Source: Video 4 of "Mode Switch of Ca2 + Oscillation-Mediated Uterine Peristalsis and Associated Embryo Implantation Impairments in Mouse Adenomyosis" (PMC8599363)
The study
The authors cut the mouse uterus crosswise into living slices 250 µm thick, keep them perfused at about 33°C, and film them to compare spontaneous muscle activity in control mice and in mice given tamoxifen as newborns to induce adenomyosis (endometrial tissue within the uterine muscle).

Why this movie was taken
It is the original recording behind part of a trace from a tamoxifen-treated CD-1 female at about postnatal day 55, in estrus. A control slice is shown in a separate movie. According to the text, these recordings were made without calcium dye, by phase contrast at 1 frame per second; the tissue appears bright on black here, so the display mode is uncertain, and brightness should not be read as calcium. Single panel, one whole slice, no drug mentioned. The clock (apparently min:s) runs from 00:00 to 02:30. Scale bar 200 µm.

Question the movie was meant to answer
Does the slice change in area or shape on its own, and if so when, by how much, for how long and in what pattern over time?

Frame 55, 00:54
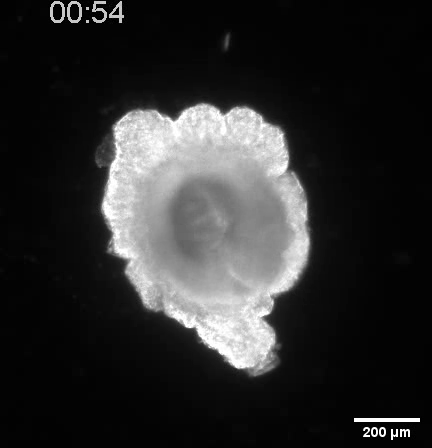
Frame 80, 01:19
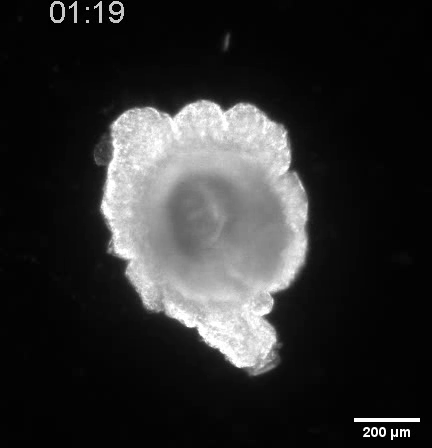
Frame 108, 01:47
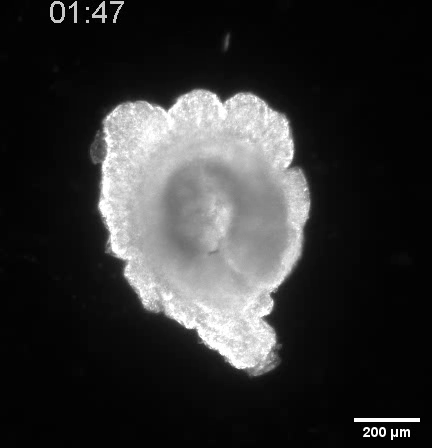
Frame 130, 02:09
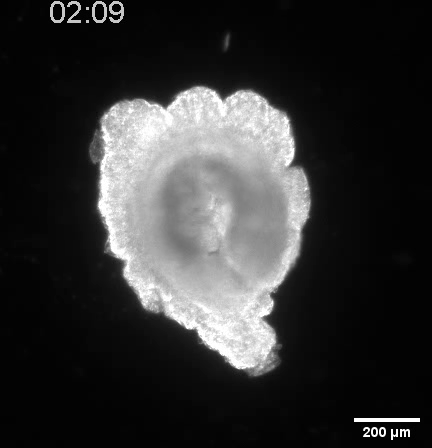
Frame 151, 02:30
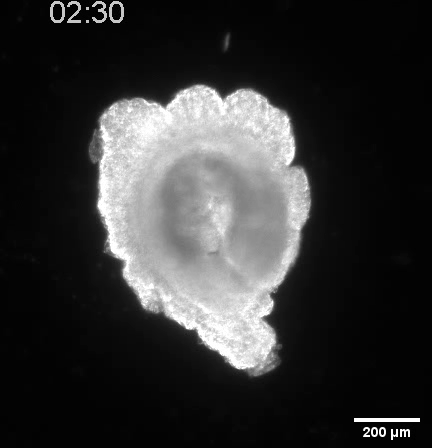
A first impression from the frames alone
The last relaxation seems to start like every between-beat easing, so the plateau may be fused beats with no separate sustained tone. Seen: after the 01:26 tightening the wall eases in the kymograph to about the usual pre-snap level (roughly 55-60 µm inside rest) by about 01:30, at a rate similar to earlier easings. No snap follows, and it passes smoothly outward through that level. It then slows greatly and is still about 16 µm inside rest at 02:30. Inference: if the first 4 s of this free relaxation superimpose on the between-beat easings, nothing besides the beats is needed to hold the plateau; one relaxation process is simply interrupted every 5 s. The contraction would then be an incompletely fused tetanus rather than beats on tone. It also means that reaching the usual eased length is not enough to trigger a beat. The slow second phase could be slowly detaching cross-bridges or viscous recoil. This goes beyond the notes, which left plateau potential and fused spikes equally open.

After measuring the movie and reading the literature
Last relaxation resembles only some between-beat easings
After a burst of uterine beats the tissue starts to relax as it did after about half of the earlier beats (6 of 11, mostly late ones) but not the early ones, so the movie cannot tell whether the beats alone hold the contraction; it also appears to show a young control animal, not an adult with adenomyosis.

Tests that go against or are missing come first. The proposal needs between-beat easings to superimpose on the final relaxation; 5 of 11, all early, do not (rms 0.39-0.64 area-%), and several start slowly or stall. In Video 2, 6 of 6 easings peak faster than the final relaxation. The proposal also needs voltage or calcium in this slice; neither exists.

What is seen: the slice is still for 30 s, clamps down, beats about every 5 s on a contracted plateau, then relaxes in two phases. Area is clean, with rest noise about 0.02%. After the last trough it rises smoothly past all 11 earlier peaks without a beat, and is 3% below rest at 02:30. Six of 11 easings, from frame 59 onwards, lie within 0.30% of the final curve, four of them within 0.13%. These fits use 3-4 samples and a free time shift. Raw wall positions show the same early/late split. Two time constants fit the final decay better than one.

What is untested: whether beats alone hold the plateau. A tone that ends with the last beat would give the same final curve. In other slices, Figs 1C and 8A show calcium still raised between spikes and sliding slowly afterwards, and the Video 1 index agrees. That meets the finding's refuting condition as written. Yet it may be spike calcium not yet cleared: in Video 6, calcium in long gaps falls to 0.12-0.15 of peak, much like the final fall. My best guess, about 55%, is spikes summing on uncleared calcium, with the slow tail partly following calcium. A separate sustained drive stays open at about 25%.

The label matters. By eye, this movie matches Fig 7A, a day-14 vehicle control, and not Fig 5B, the adult tamoxifen trace in its caption. Videos 2, 3 and 5 fit 5A, 5B and 7B, so 4 of 4 area movies suit a one-place shift. No correlation with the printed traces was computed. The behaviour should not be credited to adenomyosis.

The source paper already says of Fig 7A that the sustained plateau resulted from sequential contractions and that a burst is a sum of individual contractions. Spike bursts with and without a depolarised baseline are known in uterine muscle (PMC3084699). What is left as new is the overlay in one burst: 6 of 11 for, 5 of 11 against. It is a small detail until voltage, calcium and area are recorded together at a faster rate over many bursts.

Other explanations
1. A separate sustained drive (plateau depolarisation) under the beats, about 25%. For: 5 of 11 easings, all early, fit poorly; 6 s of tightening without easing at onset; such action potentials are known in uterine cells. Against: not needed for 6 of 11 easings. Untested: voltage.
2. Purely mechanical fusion, with calcium returning to rest between beats, about 8%. For: the later easings superimpose. Against: Figs 1C and 8A.
3. Slow cross-bridges or viscous recoil as the main cause of the slow tail, about 11%; may also contribute under the best guess. For: two-phase decay. Against: calcium also has a slow tail. Untested here.
4. Drift or artefact, under 1%: rest is flat to 0.02%.
Regional beats out of step could also explain the split beat at 56-59 and the early mismatch; not tested.

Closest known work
PMC8599363 (opened; source paper, nearest): plots this burst type in Fig 7A, ascribes the plateau to sequential contractions and shows calcium raised between spikes. Left as new: only the overlay of easings on the final relaxation, with its early/late split, in one burst.
PMC3084699 (opened, passages): uterine spike bursts from rest, on a depolarised baseline, or turning into a plateau, coupled to calcium and force. Pregnant, electrical and modelled; no slice relaxation.
PMC6002389 (opened by keyword, no matches; abstract seen): model of spike and plateau action potentials in pregnant rat myocytes.
PMC10973447 (not opened, abstract): bursts with a concurrent slow wave in non-pregnant rat uterus.

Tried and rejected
Superposition of all easings: rejected, 5 of 11 fail. My earlier wording that early beats differ by a longer hold and not a slower easing: withdrawn, since their first steps are slower and one of four holds lies in the later range. Earlier "eight of ten" crossings corrected to 8 of 11. Single-exponential decay: rejected (rms 0.40 against 0.12). Reaching an eased level as sufficient to trigger a beat: beats start from 86.97-90.22% and the final relaxation passes all 11 levels without one, but this is one terminal event. First edge trace had bad values at rest and was redone. Area from colour Videos 1 and 6 follows the colour mask; discarded. Video 2 brightness follows area; not calcium.
Not run, no calls left: null for the time-shift fit, wall-position fit, regional timing, formal superposition in Video 2, figure digitisation. Not possible from these data: voltage, or calcium in this slice.

